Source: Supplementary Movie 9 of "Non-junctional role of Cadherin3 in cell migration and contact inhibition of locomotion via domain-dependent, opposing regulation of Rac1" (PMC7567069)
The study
The authors take mesendoderm cells from gastrula-stage (stage 11.5) Xenopus laevis embryos and test how truncated forms of the adhesion molecule Cadherin3 (Cdh3) affect migration, behaviour on meeting another cell, and activity of the small GTPase Rac1.

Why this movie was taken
It is one of a set filming Rac1 activity in single cells before, during and after a cell-cell collision; the others show wild-type cells and cells expressing Cdh3 without its extracellular domain. Here cells express ΔC-cdh3, which lacks the cytoplasmic domain. Dissociated cells crawl on fibronectin-coated glass in low calcium and magnesium medium. They carry a membrane-targeted Raichu-Rac FRET biosensor; pseudocolour shows the YFP/CFP ratio, a readout of Rac1 activity. No colour key is printed; blue is presumably low and red high. Single panel, confocal, one frame every 15 s; printed clock runs from 0 to 17 min. Scale bar 20 µm.

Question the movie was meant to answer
Where in the cell is Rac1 active before, during and after contact with another cell, and how does the cell move over that time?

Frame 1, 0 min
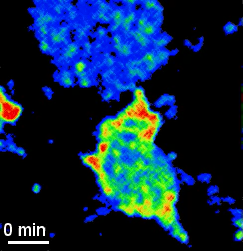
Two mesendoderm cells are on the brink of collision, and they enter it with very different Rac1 activity. In the gastrula, cells like these crawl over fibronectin using integrins, while Cdh3 binds neighbours through its extracellular domain and connects to actin through cytoplasmic catenins. Active, GTP-bound Rac1 promotes branched actin assembly and so pushes protrusions outward. ΔC-cdh3 keeps the binding domain but lacks the catenin-binding tail, so the movie tests whether contact can still redirect Rac1 and movement without that tail. Endogenous Cdh3 may still contribute.

The smaller, elongated cell has a high Raichu-Rac ratio in the broad protrusion facing its neighbour, in a pointed process on its flank and in patches along its rim, including the base of a thin process at the opposite end. Its centre is lower. Rac1 is therefore active at several edges at once, and the cell has no single clear front, although its strongest broad zone faces the neighbour. The narrow tip of that protrusion reaches the neighbour's margin; whether the membranes already adhere cannot be resolved. The large neighbour is low almost throughout, with only small scattered spots, so it probably has little Rac1-driven protrusion here, though differences in sensor expression could contribute. Direction of travel cannot be judged from one frame.

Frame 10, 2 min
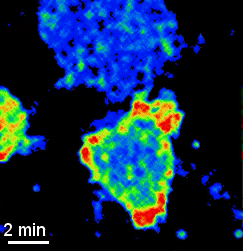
The smaller cell remodels its far end from a tail into a Rac1-active protrusion, yet keeps Rac1 high near its neighbour. Within about the first half minute the thin trailing process withdraws, probably by contraction and release of its adhesions. A high-Rac1 band then forms along that blunt end and concentrates into a lobe that advances about 6 µm. Tail release may have lowered membrane tension and allowed this, or contact may be starting to redirect polarity; the timing cannot separate the two.

On the contact side, the finger first reaches about 3 µm farther onto the neighbour's margin, then draws back about 5 µm by 0.75 min and stays linked only by thin low-ratio threads. Rac1 is strongest in it just as it withdraws, so the pullback is not a Rac1 shutdown. The protrusion then splits, and a Rac1-rich lobe spreads sideways, parallel to the neighbour's margin; contact has not stopped protrusion here. The pointed flank process also broadens into an active lobe. With Rac1 at three competing edges, the cell body gains little net displacement. The large neighbour shows no Rac1 rise at the contact, while a third, high-Rac1 cell comes further into view.

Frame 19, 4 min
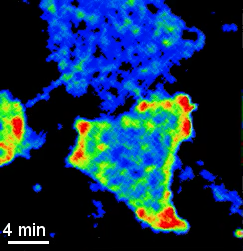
The smaller cell reaches back to its neighbour with a finger and then gives it up, while its three Rac1-active edges spread the body into a triangle. The finger regains about 5 µm by 2.75 min and narrows to a stalk. Rac1 rises to its tip at 3 min, falls to an intermediate level, and is high near the tip again at 4.25 min. Within the next 15 s the stalk shortens by about 6 µm into a blunt corner that still has high Rac1. Neither touching the neighbour nor letting go therefore needs Rac1 to switch off. Probably tension from the spreading lobes, or weak cadherin anchorage without the tail, helped pull it back. Low-ratio strands still meet that edge, so full separation is not shown.

Rac1 concentrates at the corners, while the edges between are lower and straight or concave, as expected under tension. The far lobe extends sideways by roughly 10 µm and the flank lobe by about 6 µm, but neither wins. The neighbour stays low in Rac1, yet its margin away from the third cell advances about 7 µm and a thin process, probably its own, stretches toward the third cell. Its low ratio is thus not a sign of immobility.

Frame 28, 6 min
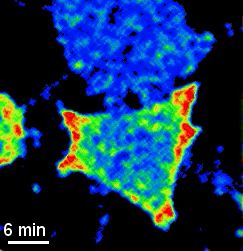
The smaller cell shifts Rac1 activity between its competing corners, and the end farthest from the neighbour loses ground. That lobe stays broad and active at first, then narrows to a tip with less high-Rac1 area. This weakens the earlier idea that contact was turning this end into a new front.

Meanwhile the lobe facing the third cell sharpens into two Rac1-rich horns, the one nearer the large neighbour advancing about 9 µm, with a concave edge between them, probably tension between adhesion points. The corner beside the large neighbour extends about 6 µm along its margin, and a spike forms on the same side. Rac1 falls to an intermediate level along the edge facing the neighbour between the corners. The opposite free edge is only slightly higher, so this need not be contact inhibition. Low-ratio bridges persist, suggesting incomplete separation.

The neighbour as a whole shifts about 5 µm away from the third cell, and its thin process toward that cell is drawn out along the same line. The process looks continuous at some moments and dotted at others, so it is probably a stretched fibre near the detection limit, and breakage is not shown. The neighbour's Rac1 ratio stays low despite this movement.

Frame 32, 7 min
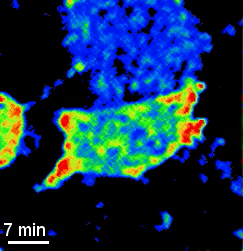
The smaller cell abandons the end farthest from its neighbour and settles closer against it, the reverse of a contact-inhibition escape. The far lobe retracts more than 25 µm within the minute, first narrowing to a thin strand anchored to a small membrane remnant. The strand breaks and the remnant stays behind, probably held by integrin adhesions that outlasted the pull of actomyosin. Rac1 is still high at the tip early in the withdrawal, so active Rac1 alone does not hold an edge out; contractile tension or weak adhesion probably overrides it.

The cell now stretches parallel to the neighbour's margin, and most of the gaps between them close, so scattered bridges become a nearly continuous apposition. At one end the horn farther from the neighbour extends roughly 10 µm, with Rac1 high behind a low-ratio tip; at the other, the spike thickens into a Rac1-rich, two-pronged lobe. Along the contact, Rac1 rises beside that end's corner but stays intermediate in the middle, so the broadened contact neither triggers a Rac1 burst nor abolishes activity. The neighbour stays low in Rac1.

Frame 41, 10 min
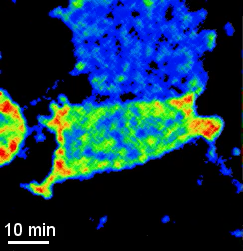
The smaller cell settles into a two-ended tug-of-war, lengthening along its neighbour's margin without turning away. Rac1 activity is strongest at the two ends. The outer lobe beside the contact pushes about 8 µm outward, first as a spike around 9 min and then as a broad Rac1-rich lobe. At the opposite end, the corner facing the third cell broadens and sprouts short prongs, while the horn beside it thins to a stalk with a forked foot. The foot is probably held by integrin adhesions under tension, as was the strand lost earlier. The lower Rac1 patches along the free side fade and that edge straightens.

The corner touching the large neighbour keeps reaching along it until after 9 min, then loses 3–4 µm; its outermost tip drops in Rac1 while the region behind stays high. Between the ends the two cells lie against each other over some 25–30 µm with small gaps. Rac1 along this contact edge is intermediate, much like that along the opposite free edge, so its low level there may reflect a straight, tensed edge as much as contact. The neighbour remains low overall, with only small peripheral projections of modestly higher ratio.

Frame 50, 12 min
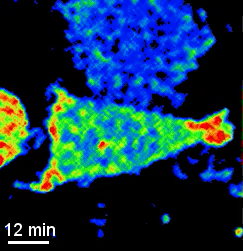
The smaller cell peels away from one end of its contact with the neighbour soon after 10 min, becoming a wedge with a Rac1-rich lobe at its tip. The corner reaching along the neighbour collapses by about 10 µm within 15 s and shrinks to a small knob. Its outermost tip had already dropped in Rac1, but the region behind is still high, stays high in the knob, and fades only over the next half minute or so as the cell absorbs it. A local loss at the tip could have helped release it; a wider shutdown did not come first. Pull from the adjacent lobe, plus weak anchorage without the catenin-binding tail, probably broke the hold.

The freed edge stays moderate in Rac1 and straightens into a slope, with no new protrusion there. The lobe advances about 5 µm more and forks, while the opposite end keeps a nearly continuous Rac1-rich edge facing the third cell. There, the foot's stalk thickens into the body, so this anchor has not snapped as the earlier strand did. With both ends holding, the body gains little ground. The two margins still meet along the middle of the contact, and the neighbour stays low in Rac1, so separation is only partial.

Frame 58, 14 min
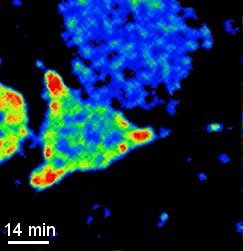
The smaller cell resolves its tug-of-war by losing the outer lobe, and its body recoils about 5 µm toward the third cell. The lobe first pushes a Rac1-rich prong slightly farther out. After 13 min it withdraws the prong and rounds into a club on a narrowing neck, with Rac1 confined mainly to the rim, then rising again along the stalk at 14 min. It then collapses by more than 30 µm within a single 15 s interval, leaving a membrane remnant near its old tip. Such speed, at least 2 µm per second, suggests elastic or actomyosin recoil after integrin adhesions failed, rather than gradual actin disassembly. Rac1 is high just before the collapse and in the retracted tip, so its shutdown is again not required.

Before that release, the horn beside the large neighbour was already extending; it gains about 9 µm and becomes Rac1-rich. At the foot, the thin process withdraws, leaving a small remnant, and a broad Rac1-rich lobe replaces it. The recoil also opens a gap between the neighbour and the cell's vacated side, while the two still meet nearer the horn. The cell thus shifts along the neighbour's margin and stays partly attached, with the neighbour still low.

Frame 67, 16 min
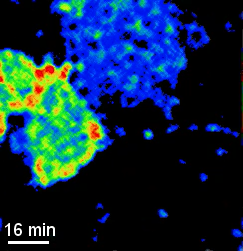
The smaller cell draws in the last of its outer lobe and meets the third cell, starting a second collision with Rac1 still high. The retracted tip first thins to a stalk, then shortens by roughly 13 µm just before 15 min, leaving a beaded low-ratio strand, probably membrane still attached to fibronectin. Rac1 remains concentrated along the blunt edge left behind, so activity survives the lost protrusion once more.

Meanwhile the horn between the other two cells broadens into a Rac1-rich, multi-pronged lobe, probably through branched actin growth. Thin low-ratio processes already span the gap to the third cell, so the two may sense each other before their bodies touch. The third cell then closes the last several micrometres within about 15 s, shortly before 16 min, so both cells contribute to the encounter. Their border becomes hard to resolve, with strong Rac1 patches along and beside it. Contact therefore does not suppress Rac1 in the horn within the first 45 s, though optical overlap prevents assigning every patch to one cell. The foot lobe merges into a rounded, less active edge, while the smaller cell still meets the large, quiet neighbour along its other side. Separation remains incomplete.

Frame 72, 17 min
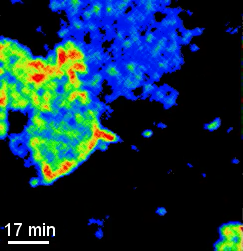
The smaller cell keeps protruding while touching two cells, rather than withdrawing from either. Its horn, wedged between the third cell and the large neighbour, grows about 10 µm into a broad, Rac1-rich lobe. The lobe now occupies ground where the neighbour's margin lay, by overlapping it or displacing it; this view cannot tell which. Rac1 stays strong where lobe and third cell meet, about two minutes into that contact. It looks weaker along the deeper part of their border in the last frame, too briefly to call inhibition.

On the free side, near the base of the lost outer lobe, a Rac1 patch becomes a spike about 5 µm long, active almost to its tip, probably through renewed actin assembly there. The edge between spike and foot corner straightens, as under tension, and Rac1 rises at that corner, so its earlier dip was temporary. The neighbour stays quiet despite contact, and another Rac1-active cell enters view. In this cell, Rac1 moves among protrusions during contact without producing a clear escape; whether contact drives that redistribution cannot be told without a record from before it.

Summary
Mesendoderm cells crawl by Rac1-driven actin protrusion and integrin grip on fibronectin, while cadherins bind neighbours. Here ΔC-cdh3 can bind but cannot recruit catenins through its own tail. At 0 min the smaller cell's tip already reaches a large, low-Rac1 neighbour, with Rac1 high in the protrusion facing it and at other edges. That finger withdraws, returns and is lost by 4.5 min, leaving Rac1 at three corners of a spread, triangular body. Near 7 min the end farthest from the neighbour collapses and the gaps between the two cells largely close. By 10 min the cell is stretched along the neighbour's margin between two Rac1-rich ends. It peels from one end of the contact soon after 10 min, and its outer lobe collapses within 15 s just after 14 min, so the body recoils toward a third cell. They meet shortly before 16 min, and in the last frame a broad Rac1-rich lobe is wedged between the third cell and the neighbour. The large cell stays low in Rac1 throughout, although it shifts roughly 15 µm in the first 7 min.

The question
The movie answers partly. Before the second collision (10 and 14 min), Rac1 is concentrated in several competing lobes, including those facing the third cell; the first collision has almost no pre-contact record. During contact, Rac1 is high in protrusions at the ends of the touching edge (0, 4, 10 and 17 min). Along the middle of the broad contact with the neighbour it is only intermediate from about 5 to 14 min, but about as low along the opposite free edge, so this is not clear contact inhibition. In neural crest, contact lowers Rac1 at the touching side and raises it at the free edge (PMC2913244). Here the cell slides along its neighbour and toward the third cell rather than turning away. "After" is poorly covered: contact is partly released at 4.5, 10–11 and 14 min, but full separation is never shown.

In the companion wild-type film, Rac1 also stays high at the contact for the first two minutes or so, then a Rac1-rich flank lobe leads the cell away about 8 min after contact. High Rac1 at an early contact is therefore not special to ΔC-cdh3; the lack of a single new front and of escape within 17 min is the difference. In the companion transmitted-light film, however, a ΔC-cdh3 cell does leave after roughly 18 min, so this movie may simply end too soon. One cell per condition cannot show that the missing tail causes the difference.

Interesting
1. Protrusions collapse with Rac1 still high in or just behind them (4, 7, 10 and 14 min). Contraction or adhesion failure may override Rac1, although the sensor could lag behind true activity. I am confident of the pattern, less of the cause. Test: image Rac1, RhoA and paxillin in matched cells, with and without a ROCK inhibitor.

2. The large neighbour moves and draws out a long thin process at low Rac1, and shows no clear Rac1 rise on contact. It may be a different cell state, or its sensor signal may be weak; I am unsure which. Test: measure expression, calibrate with dominant-negative and constitutively active Rac1, and compare many pairs.

3. Competing lobes appear mechanically coupled: losing one lets the body shift toward those remaining. Tension release may favour surviving fronts, though the horn was already growing before the 14 min collapse. Moderate confidence in the coupling, low in the mechanism. Test: sever one lobe by laser and follow Rac1 and membrane tension at the others.

